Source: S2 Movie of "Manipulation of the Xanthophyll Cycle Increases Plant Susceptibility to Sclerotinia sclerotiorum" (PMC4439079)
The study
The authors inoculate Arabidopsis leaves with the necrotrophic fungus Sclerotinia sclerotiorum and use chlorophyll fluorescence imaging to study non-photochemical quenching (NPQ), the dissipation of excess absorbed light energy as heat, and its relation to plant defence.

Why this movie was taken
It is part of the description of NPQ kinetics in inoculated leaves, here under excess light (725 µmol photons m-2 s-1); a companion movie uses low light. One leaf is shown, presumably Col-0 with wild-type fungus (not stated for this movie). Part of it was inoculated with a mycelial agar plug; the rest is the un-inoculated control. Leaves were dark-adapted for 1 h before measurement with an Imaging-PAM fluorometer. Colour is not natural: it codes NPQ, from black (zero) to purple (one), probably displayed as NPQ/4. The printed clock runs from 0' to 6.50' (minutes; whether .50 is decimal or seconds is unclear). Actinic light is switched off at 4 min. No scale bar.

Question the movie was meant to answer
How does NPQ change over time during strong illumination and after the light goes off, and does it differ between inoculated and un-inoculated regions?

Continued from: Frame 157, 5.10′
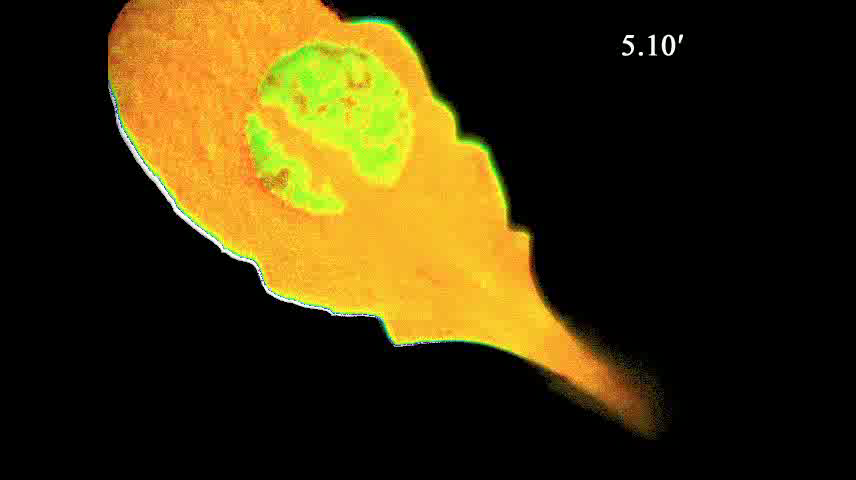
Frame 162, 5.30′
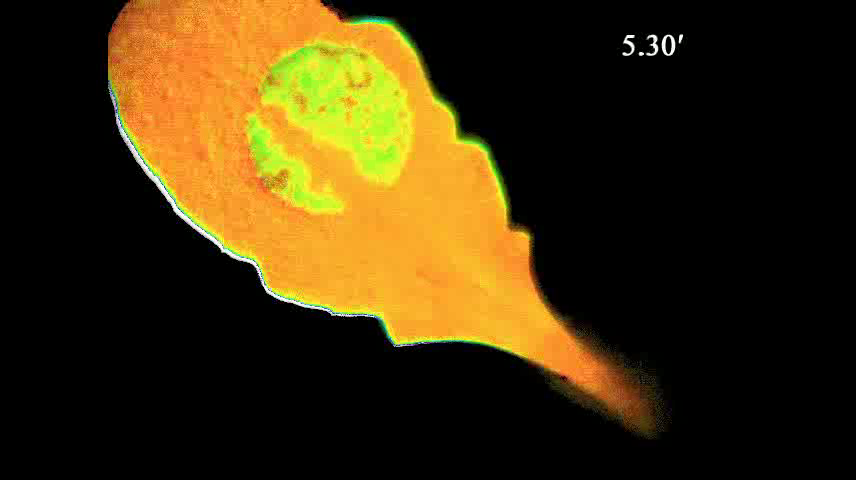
The leaf's healthy mesophyll is still slowly relaxing heat dissipation 90 s after lights-off: NPQ slips a little further, by similar small amounts in the basal half and toward the tip, and the blade base beside the petiole has now lost its excess. The basal half still reads above the tip, but its remainder at 5.10′ was not all lasting quenching. This gentle tail probably reflects the last of the proton gradient dissipating and PsbS switching off, slowed by zeaxanthin.

In the probable inoculation site, cells on both sides of the midrib also lose a little NPQ, by an amount that looks similar to the blade's, so the gap hardly changes and its boundary stays put. The contrast thus arose mainly in the first 30 s of darkness: these cells chiefly lack the rapid relaxation, while a slow one continues. Zeaxanthin-dependent quenching that no longer needs a strong proton gradient would fit, as would partial photosystem II damage; NPQ alone cannot choose.

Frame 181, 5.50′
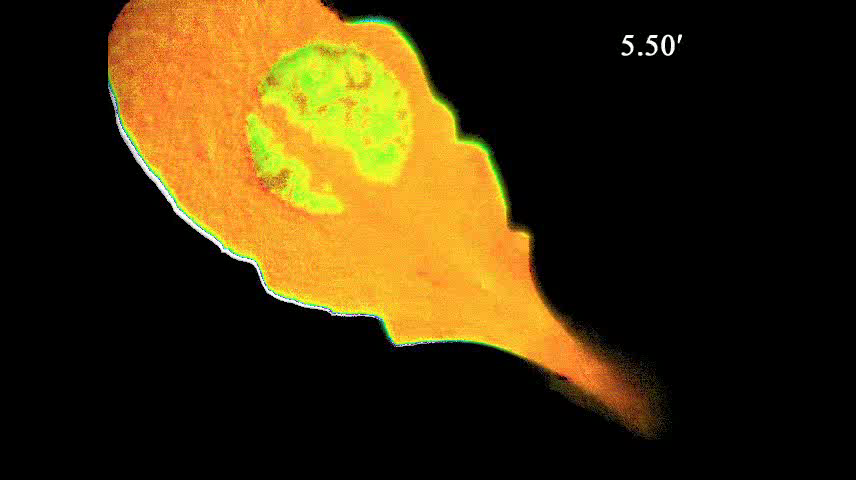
The leaf's healthy mesophyll has nearly stopped relaxing heat dissipation: 110 s after lights-off, NPQ across the blade, midrib and petiole is essentially unchanged over these 20 s. The rapidly reversible, PsbS-dependent part is therefore probably almost spent. In other Arabidopsis leaves lit for 5 min, the slower component linked to zeaxanthin decayed over about 200–500 s (PMC5727089), and photoinhibition takes longer, so either could hold the non-zero remainder.

In the probable inoculation site, cells on both sides of the midrib keep their higher NPQ, with the same boundary and the same low patches in core and arc. The midrib strip stays at the blade's level. A proton gradient still leaking away should let these cells keep closing the gap on the blade. Its stability over this short step favours a longer-lived component, such as retained zeaxanthin or damaged photosystem II, though a sustained acid lumen, perhaps from fungal oxalic acid, is not excluded.

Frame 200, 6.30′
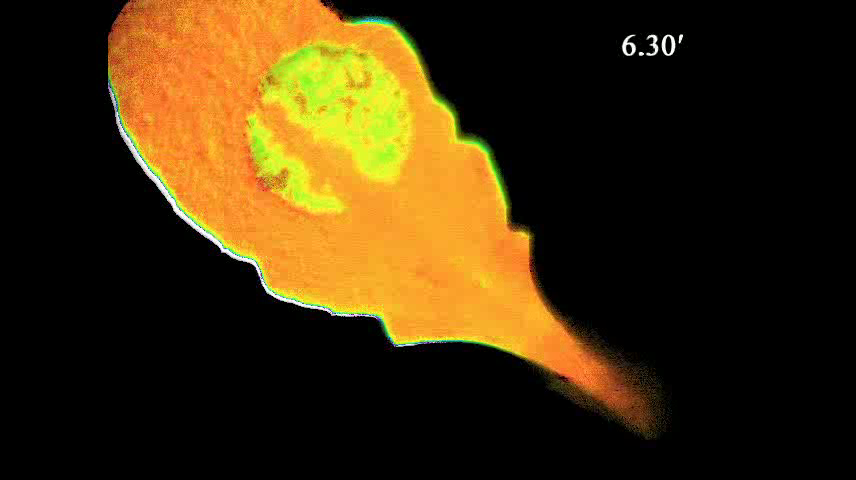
The leaf's healthy mesophyll shows at most a very slow further relaxation of heat dissipation: the basal half reads slightly higher at 6.10′, the tip unchanged, and then the whole blade and midrib dip to just below their 5.50′ level by 6.30′, 150 s after lights-off. Quenching should not rebuild in darkness, so the uneven steps probably include small reading-to-reading variation, and the overall drift is safer evidence than either step. It fits slow loss of quenching, perhaps the last lumen acidity or zeaxanthin-supported quenching fading.

In the probable inoculation site, cells on both sides of the midrib also slip a little by 6.30′, at least as much as the blade, so their higher NPQ is not wholly fixed. Yet they remain clearly above the blade, with the same boundary and low patches. That still favours a long-lived component, such as retained zeaxanthin or damaged photosystem II, alongside a slowly reversible one. The unchanged border shows no outward spread of the defect during these 40 s, which is too short to judge fungal advance.

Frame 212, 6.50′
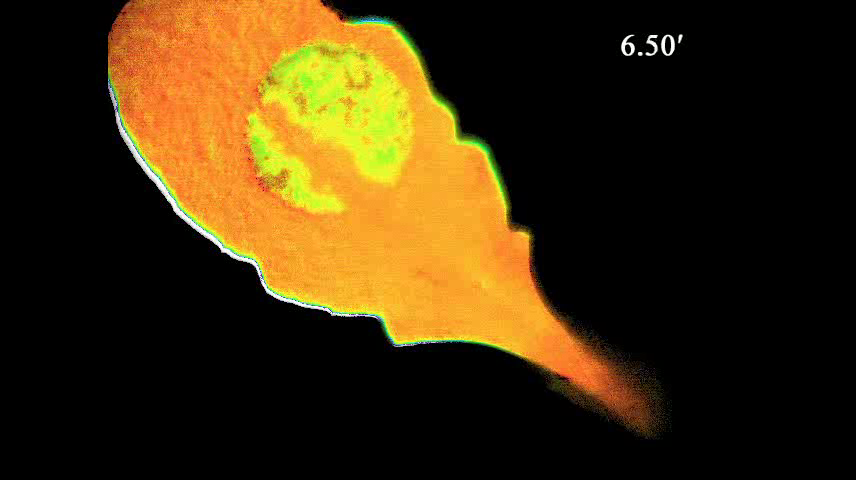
The leaf's mesophyll has settled close to its residual level of heat dissipation. At 170 s after lights-off, NPQ in the blade and midrib is essentially unchanged since 6.30′, so whatever relaxation continues is now too slow to separate from reading-to-reading variation over 20 s. The healthy remainder is low but not zero, which fits zeaxanthin-linked quenching or slight photoinhibition.

In the probable inoculation site, cells flanking the midrib keep clearly higher NPQ, with no change beyond that variation, and the low patches, border and blade-like midrib strip hold. Across the series, much of this tissue induced quenching slowly in strong light and then failed to release it quickly, so the fungus probably changes how quenching is controlled rather than simply abolishing it.

Retained zeaxanthin, a persistently acid lumen and photosystem II damaged during the light all remain possible. Pigment measurements and longer darkness would help separate them, and a fungus-free plug would test for contact effects.

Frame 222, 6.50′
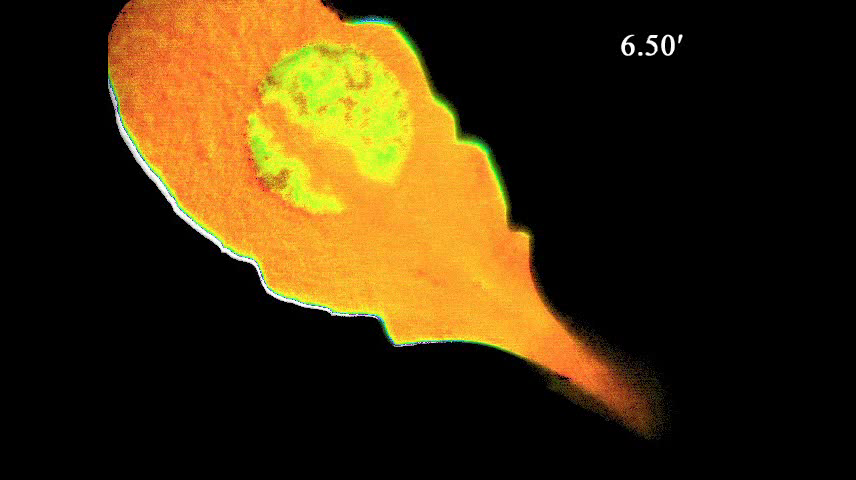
The leaf's mesophyll shows no further relaxation of heat dissipation: the 6.50′ reading is still on screen, so this stillness does not mean that the residual quenching is permanent.

In this last reading, the tissue that kept extra NPQ forms two lobes, while the midrib strip between them matches the blade. One possible reason is that a plug sits poorly over the vein, leaving its cells less exposed to hyphae and oxalic acid; vein tissue may also resist attack better. Either would fit a local, contact-dependent effect, with no visible spread into the un-inoculated blade during these minutes. The leaf therefore ends with regional differences in quenching control, but their molecular cause remains open.

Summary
In strong light, chloroplasts pump protons into the thylakoid lumen. Other work shows that this activates PsbS quickly and drives zeaxanthin synthesis over minutes, so surplus energy leaves as heat. From a dark-adapted zero (0′), the healthy mesophyll switched on NPQ by 20 s, rose steeply to 2 min, less through 3 min and only slightly until 4.00′. Within a roundish area, probably the inoculation site, most tissue induced slowly. Islands and midrib-flanking cells led at 20′ and 40′, but the blade caught up by about 2 min. At 4.00′ more than half of the site's tissue outside the midrib strip still read below the adjoining blade, lowest in an outer arc and core patches; the rest had drawn level.

After lights-off at 4 min, healthy NPQ fell sharply by 4.30′, then slowly to a low residue at 6.50′. The petiole and adjoining base relaxed later but caught up by 5.30′. Much of the site relaxed little and stayed above the blade; the midrib strip crossing it relaxed normally. The fungus probably disturbs both the onset and the release of quenching, without visible spread. Retained zeaxanthin, a persistently acid lumen and photosystem II damaged during the light all remain possible.

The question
For this leaf, the movie clearly answers the kinetic question: NPQ builds quickly, slows, then relaxes quickly and afterwards slowly. The regions also differ, and the difference reverses. Most of the site is lower than the blade at 40′ and much of it still is at 4.00′; at 5.10′ and 6.50′ almost all of it outside the midrib strip is higher. The reversal first appears at 4.30′.

Attributing this to infection is only partly supported. The site's position is inferred, there is one leaf and no fungus-free plug, and slight leaf movement or lower starting fluorescence could alter NPQ at edges and in damaged tissue. A similar site, again with a spared midrib strip, appears in the companion low-light leaf. There it exceeds the blade in the light from 1.30′ and remains above it in darkness, so slow release does not require excess light. In another companion movie, a leaf infiltrated with acidic oxalate (pH 3) keeps NPQ in darkness while the pH 7 leaf falls to near zero. This makes acidity plausible, but this movie does not show the mechanism.

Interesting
1. Cells that led at 20′ and 40′ did not retain the most quenching. In the first 30 s of darkness they dropped more than their slow-inducing neighbours, and by 6.50′ they ended no higher, probably slightly lower. Fast onset and slow release may therefore mark different degrees of attack. I am confident of the lead and the larger drop, less so of the cause. Electrochromic-shift measurements of the proton gradient, with or without nigericin, could test this.

2. The midrib strip within the site behaves like the healthy midrib: slow early, then relaxing normally. Poor plug contact over the vein or vein resistance could spare it. The pattern is clear and recurs in the low-light leaf; the cause is a guess. Staining hyphae, mapping oxalate and pressing plugs evenly across veins could separate these.

3. Healthy tissue reaches higher NPQ in the basal half than toward the tip by 4.00′. Tissue age, PsbS content or xanthophyll pool size might explain it. Uneven illumination is less likely, because companion leaves pointing the other way show a weaker gradient of the same sense along the leaf. I am moderately sure of the gradient, but not its origin. Rotating uninfected leaves under the lamp and assaying pigments and PsbS by segment would test it.

